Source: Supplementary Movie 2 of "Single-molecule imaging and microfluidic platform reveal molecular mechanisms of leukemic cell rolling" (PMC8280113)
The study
The authors perfuse human CD34-positive blood stem/progenitor cells or KG1a cells (a human leukemic progenitor line) through a microfluidic channel coated with recombinant human E-selectin. They image the cells' selectin ligands, CD44 and PSGL-1, during rolling, including on thin membrane extensions called tethers (behind the cell) and slings (in front).

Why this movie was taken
It is part of the basic description of how these extensions behave over time on untreated cells. A live KG1a cell, labelled before perfusion with Alexa Fluor 647 anti-CD44 antibody (clone 515), is filmed at a shear stress of 6 dyne/cm² (0.6 Pa). There is a single panel and a single channel: dark blue to white shows increasing CD44 fluorescence, which also outlines the membrane. Imaging is wide-field, so out-of-focus light contributes to the glow around the cell body. Exposure is 30 ms; the frame interval is not stated and no clock is printed. The flow direction is not marked. Scale bar 20 µm.

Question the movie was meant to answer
What happens to the thin CD44-labelled extensions of a cell over time as it moves over E-selectin under flow?

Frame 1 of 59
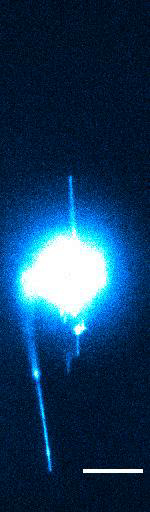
A KG1a cell is held on E-selectin by its glycosylated ligands, CD44 and PSGL-1, whose fast-forming, fast-breaking bonds normally let a cell roll under shear instead of being swept away. In other rolling leukocytes, bonds at microvillus tips can pull the membrane into long tethers behind the cell, which share the load and slow it; detached tethers can swing forward and become slings. Anti-CD44 marks both the ligand and the membrane carrying it, so the movie can follow how these extensions form, persist, detach or get recycled.

The cell is already bound and extended along one axis. One thin extension reaches about 20 µm from one side of the body; on the opposite side, a longer one reaches roughly 50 µm, alongside short stubs and a CD44-rich patch close to the body. The long extension is blurred near the cell but sharp beyond a bright spot, suggesting that it slopes down from the body and then lies near the coated surface. The spot may be an anchorage point or a bead of gathered membrane. The body's signal is saturated and out of focus, so its true edge is hidden. With flow unmarked and no motion yet, I can't say which side carries tethers and which slings.

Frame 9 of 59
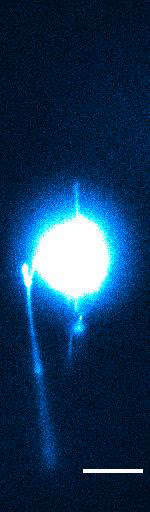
The cell creeps about 4 µm over E-selectin while its long extension stays fixed at the far end. Between the first frames, the sharp part of that extension switches from its far half to its near half, and the short stubs blur at the same moment. This points to a refocus to a higher plane rather than remodelling, and it supports the earlier reading that the extension slopes down from the cell to the surface. The early rounding of the body probably also comes from this refocus, but the creep goes on after it and carries both edges of the body the same way.

The raised end now appears as a fork: a CD44-rich knob and a second arm that joins the body. Over the following frames a gap opens between knob and body, and the strand to the CD44-rich patch becomes clearer. The opposite extension shortens from both ends, as the body advances and its tip draws back about 2 µm toward the cell, a sign of retraction, though the refocus may exaggerate it. If the creep is downstream, the long extension is a trailing tether bearing load and the short one a sling. No extension visibly detaches.

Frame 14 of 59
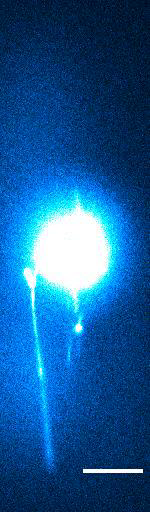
The cell is still held by fixed contacts with E-selectin and creeps another micrometre or two away from them. The long extension's far end and the CD44-rich patch both stay put as the strand between patch and body lengthens slightly, so the patch behaves like a second anchorage. The long extension pivots about its far end toward the cell's axis, and its forked root compacts as the knob draws toward the junction. Tension probably pulls the free arm into line and merges it with the loaded membrane, which would feed or thicken the tether.

On the opposite side, the short extension's tip withdraws by roughly 2–3 µm, gradually and before the haze rises. A free tip being reabsorbed by membrane tension would explain this, though tilting out of focus is possible.

In the last frame the long extension and the patch sharpen together, indicating refocus rather than CD44 clustering; the haze, brightest on one side, may come from another labelled cell passing out of focus. No anchorage visibly fails.

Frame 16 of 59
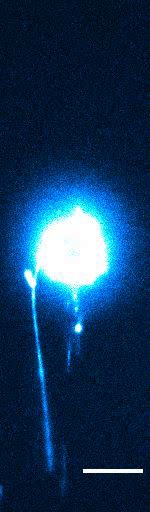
The cell's contacts with E-selectin hold through this interval: the long extension's far end, the CD44-rich patch and the knob at the forked root all stay within about a micrometre of where they were. The haze vanishes in one step while the extensions persist, which supports a second labelled cell passing out of focus. The dimmer extension and smaller saturated body therefore reflect lost background, not CD44 loss or shrinkage.

With the haze gone, the strand to the patch looks beaded, and two fine strands are clearer beyond it, away from the body. The patch may be an intermediate attachment or gathered membrane, rather than the sole end anchorage I implied. On the opposite side, only a short pointed projection remains distinct, consistent with continued reabsorption, though its faint tip could be lost in the glow.

A faint streak appears beside the long extension's far end in the last frame only. It may be labelled material carried past and blurred by flow, or a neighbour's extension; a new tether from this cell is not established.

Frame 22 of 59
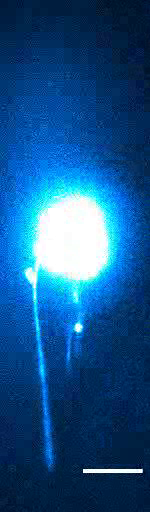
The cell stays tethered to E-selectin but slips slowly: the long extension's far end and the CD44-rich patch hold still while the body creeps about 3–4 µm away from them, mostly in the later frames. Bonds at these contacts are probably sharing the drag, even if individual bonds turn over, while membrane is paid out or hidden contacts under the body are exchanged.

The flow direction becomes more readable. The streak beside the far end vanishes after one frame, so it was probably passing material rather than a new tether. At the field's edge, a labelled object appears about 20 µm nearer the cell's level from one frame to the next. If this is one object carried by flow, flow runs from the long extension's far end toward the body, making that extension an upstream tether and the short opposite projection a sling.

Haze returns, strongest to one side of the body, probably from another out-of-focus cell. It hides the projection and the body–patch strand, so their apparent loss is not evidence of retraction or breakage.

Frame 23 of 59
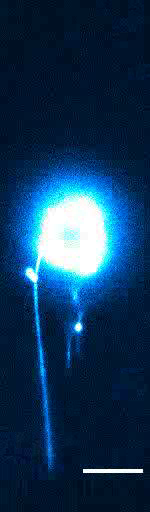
The cell remains held on E-selectin, creeping by no more than about a micrometre. The long extension's far end, the knob at its forked root and the CD44-rich patch all keep their positions, so the bonds there are probably still sharing the drag.

The haze clears in a single step, leaving the strand between body and patch, and the two fine strands beyond it, intact. This confirms that they were masked rather than broken or retracted. The haze was strongest beyond the body, on the side away from the long extension. That fits a labelled cell leaving downstream and modestly supports the proposed flow direction.

A curved arm visibly links the body to the knob's junction, so the presumed tether remains continuous with the cell membrane. The short opposite projection does not reappear, but the creeping body has now reached the place where its tip was last seen, so any remaining stub would lie within the glow; complete reabsorption is possible but not shown. The body's centre drops below saturation while its rim stays bright, as expected for surface CD44 once background light is removed; this does not indicate CD44 redistribution.

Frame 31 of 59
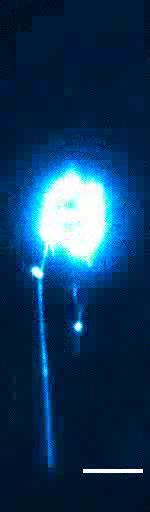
The cell gives way slowly under load: the body moves about 6 µm away from the long extension's far end, its largest shift in recent notes, in uneven steps of up to about 2 µm. The direction supports the proposed flow and makes the long extension a trailing tether.

One of the two fine strands beyond the CD44-rich patch disappears in a single step early in this interval and stays absent, although the neighbouring strand and patch remain visible without haze. Its bonds to E-selectin probably failed, passing load to the remaining contacts; merging with its neighbour is also possible, because the break itself is not seen.

The main tether's far end and the patch hold. The knob swings about 2 µm toward the cell's axis while the arm joining it to the body lengthens, so the added length lies at the root, probably membrane drawn from the body. The body stays slightly drawn out along the pull, roughly 27 by 23 µm in its bright outline, and that outline becomes uneven, perhaps through tether pull, though glow and saturation make its true shape uncertain.

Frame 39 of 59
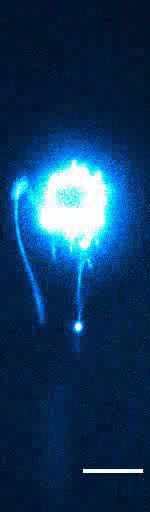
The long tether loses its far anchorage on E-selectin. It holds until frame 36, with only small shifts at its root, then its far end is swept toward and alongside the cell, ending nearly 50 µm from its old site by frame 39. The bonds there probably failed under load, although the rupture itself is not captured. The released tether follows the proposed flow direction, which strengthens that reading. It bows and shortens from roughly 65 to 50 µm as its far end outpaces the knob, consistent with elastic recoil plus drag, though tilting out of focus could contribute.

The knob swings past the body's flank and blurs, probably rising off the surface. If the root arm still connects it to the body, this is a tether becoming a sling; no connection is visible through the glow, so complete severing remains possible.

The body does not jump at the release. It creeps about 4 µm over the whole interval, at much the same pace before and after. In rolling neutrophils, a tether break usually produces a forward jump because the tether was bearing load (PMC4928115), so here other contacts probably carried most of the drag already. The CD44-rich patch stays fixed while its kinked strand becomes straight and continuous, suggesting that this second tether was among them, together with any hidden contacts beneath the cell.

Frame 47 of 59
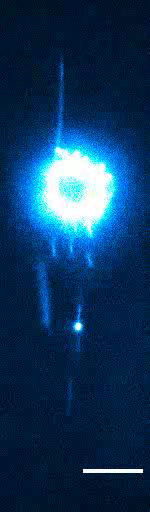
The released tether becomes a sling: its free end swings past the flank and, by frame 43, extends straight about 30 µm downstream from the body, roughly half the length of the original tether. In frame 40 its knob visibly joins the body, so the earlier possibility of complete severing now looks unlikely. The cell thus keeps this membrane and its CD44. Drag probably straightens the sling; in other rolling cells, slings can later bind ahead of the cell, but no anchorage is established here.

The second tether then weakens. Its strand is continuous until frame 43, breaks up in frame 44 and is nearly gone between body and patch by frame 46, while the patch and short stubs at both ends persist. The membrane probably ruptured, leaving an anchored CD44-bearing remnant, though extreme thinning or defocus remains possible. The body creeps 4–5 µm over the interval, about 2 µm of it after the strand starts to fade and again without a jump, fitting hidden contacts that still hold it.

Brief streaks are probably labelled material carried past, not new tethers.

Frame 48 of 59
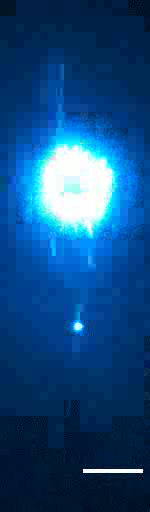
The cell holds on to E-selectin, its body advancing by no more than about a micrometre since the previous frame. With the long tether released and the second apparently broken, bonds hidden beneath the cell, or short tethers at its upstream edge, are probably carrying the drag. Two of the short upstream projections are still recognisable there, but whether their tips are anchored is not shown.

The CD44-rich patch stays exactly in place with a short stub of strand, as expected for a membrane remnant still bound to the surface. The sling remains on the downstream side, in line with the flow, with no sign of a new attachment.

Background light rises around the cell in one step, as in earlier passages, probably from another labelled cell out of focus. Compression also erases faint detail, so the missing fine strands are not evidence of further breakage. The broad streak upstream of the body lasts only one frame, fitting passing material.

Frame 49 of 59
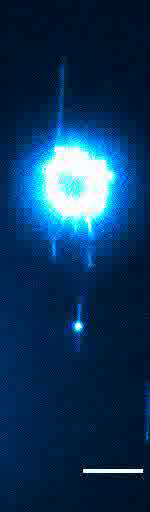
The cell is still slowed by its E-selectin contacts, creeping about a micrometre, and its second tether now looks broken or drawn extremely thin. The background light clears in one step, yet the stretch between the short upstream projections and the remnant at the CD44-rich patch stays almost dark for roughly 10 µm, so haze was not hiding a strand of the former brightness; a thread too faint to distinguish from background after compression remains possible. The patch keeps its position with a stub pointing downstream and a fainter piece upstream, as expected for CD44-bearing membrane left bound to the surface and aligned by flow.

Two short projections upstream of the body keep their tips in place, and one ends in a small foot. These may be short tethers sharing the drag with contacts beneath the cell, though anchorage is unproven. The sling persists, straight and about 30 µm long downstream, without a visible new attachment. The line at the field's edge is probably passing material or part of a neighbouring cell.

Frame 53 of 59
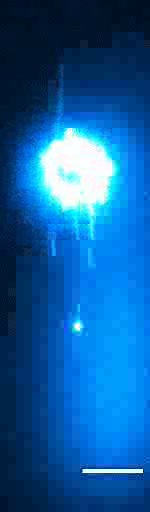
The cell creeps about 3–4 µm downstream on E-selectin, at a fairly even pace, while its short upstream projections hold. Their tips stay within about a micrometre of their sites as the body moves away, and the visible part of the longer one extends by about the same amount. Such fixed tips support the earlier suggestion that these are anchored short tethers, now probably taking up load after the longer tethers failed. A strand between them also becomes clearer, though the body's retreating glow may simply have uncovered it.

The sling's tip stays put while the body advances toward it, shortening the visible gap. A free sling of constant length should be carried along, so the tip may have bound E-selectin ahead of the cell; partial reabsorption could look the same.

The CD44-rich remnant does not move, confirming its independence from the body. Upstream haze comes and goes in frame 50 and returns more strongly in frame 53, probably from other labelled cells passing out of focus, so strands that look faint or interrupted in frame 53 need not have broken.

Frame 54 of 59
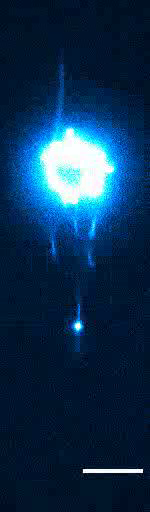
The cell advances by less than a micrometre on E-selectin in this step, continuing its slow downstream creep. Its short upstream projections probably still share the drag with contacts beneath the cell. The upstream haze clears in one step and shows these projections still present, with their tips within about a micrometre of their earlier sites, so their interrupted look was masking rather than breakage. The projection on one flank looks kinked or made of two segments, which could be a bend at an intermediate attachment or two overlapping strands.

The CD44-rich remnant also stays fixed with its stub pointing downstream. The membrane between it and the cell remains dark or barely detectable without haze, which fits rupture or extreme thinning of the second tether.

The sling keeps its length and line downstream. Its tip is steady, but because the body hardly moved either, this frame cannot test whether the tip has bound E-selectin.

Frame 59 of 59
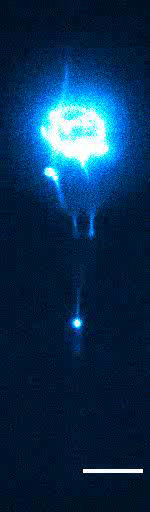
The cell slips about 12 µm downstream, braking as it goes: the body covers about 4 µm in the first step and only about 1 µm in each of the last two. In that first step, the two farthest upstream projection ends vanish without haze, so their bonds to E-selectin probably failed and released the body. Two nearer tips hold within about a micrometre of their sites. One now connects through a lengthening strand to a CD44-rich knob, which emerges at the body's flank and separates from it as the body recedes. The body also draws to a point upstream. Membrane is probably being pulled into these surviving tethers, which take up load and slow the cell.

The sling's tip does not advance with the body: it stays within about 2 µm while the body's front comes about 11 µm closer. A free sling would have to retract at the same changing pace as the body moves, so this favours attachment ahead of the cell, but the sling's sideways shift of about 2 µm in the last frame and its fading leave reabsorption possible. The CD44-bearing remnant stays behind, still bound.

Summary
A KG1a cell resists flow through bonds between E-selectin and ligands such as CD44, carried partly on thin membrane tethers. Drag pulls membrane into the tethers, which probably share load until anchorages or membrane fail. Times are frame numbers because the interval is unknown. Flow direction is inferred from movement; cells in the study's other movies also trail tethers as they advance.

Through frame 36, the long upstream tether held while the body crept downstream and a finer strand disappeared (between frames 24 and 25). By frame 39 its far end had released; by frame 43 it extended downstream as a sling. The second tether faded in frames 44–46, leaving a CD44-rich remnant on the surface. Short upstream tethers then appeared to hold the cell. Some vanished after frame 54, and the body slipped about 12 µm before slowing as surviving strands lengthened.

The body was never fully arrested. It crept mostly by 1 µm or less per frame, advancing nearly 40 µm between frames 16 and 59. The remnant stayed within about 2 µm.

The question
The movie answers it partly. The extensions persist over many frames but have different fates. The long tether persists, detaches and becomes a sling (frames 36–43), with its knob visibly joined to the body in frame 40. A second tether apparently ruptures and leaves membrane behind (frames 43–49); only a trace barely above background remains in the gap, so extreme thinning is not excluded. Short tethers hold or disappear, and survivors lengthen (frames 49–59). The original short downstream projection retracts about 4 µm at its tip (frames 1–14) before the advancing body's glow hides it.

Tether-to-sling conversion is clear. The rupture sites, the fate of lost strands and sling attachment are not. Neither loss of a long tether made the body jump, unlike the jumps that follow tether breaks in rolling neutrophils (PMC4928115); only the slip after frame 54 did, when short tethers went. The short tethers and hidden contacts therefore probably carried much of the load. Missing timing prevents calculation of lifetimes or speeds, while glow, defocus and compression hide tether roots. One cell cannot establish how common each fate is.

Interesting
1. The cell leaves CD44-bearing membrane on E-selectin. In vivo, neutrophil tethers can also break and leave elongated pieces behind (PMC8230032). This could remove ligand from the cell or provide a foothold for followers. I am fairly sure of the remnant, but not of its role. A membrane dye, PSGL-1 co-labelling and tracking of later cells would test it.

2. The sling's tip stays within about 2 µm while the body advances some 20 µm toward it (frames 43–59). It may have bound E-selectin ahead of the cell. Reabsorption is the alternative, but in the study's movie of a retracting sling the tip moves back upstream, which it does not do here. Confidence is moderate. Surface-selective imaging or brief flow reversal could test anchorage, with E-selectin-free patches as a control.

3. CD44-rich knobs mark tether roots or junctions, and one separates from the body as a strand lengthens (frames 55–59). They could be membrane reservoirs, merged tethers or CD44 clusters. Grape-like structures of unknown nature also occur on neutrophil tethers (PMC4928115). I am confident the knobs exist, but unsure of their nature. Comparing CD44 with a lipid dye would separate clustering from extra membrane; altering cortical actin attachment could test membrane supply.

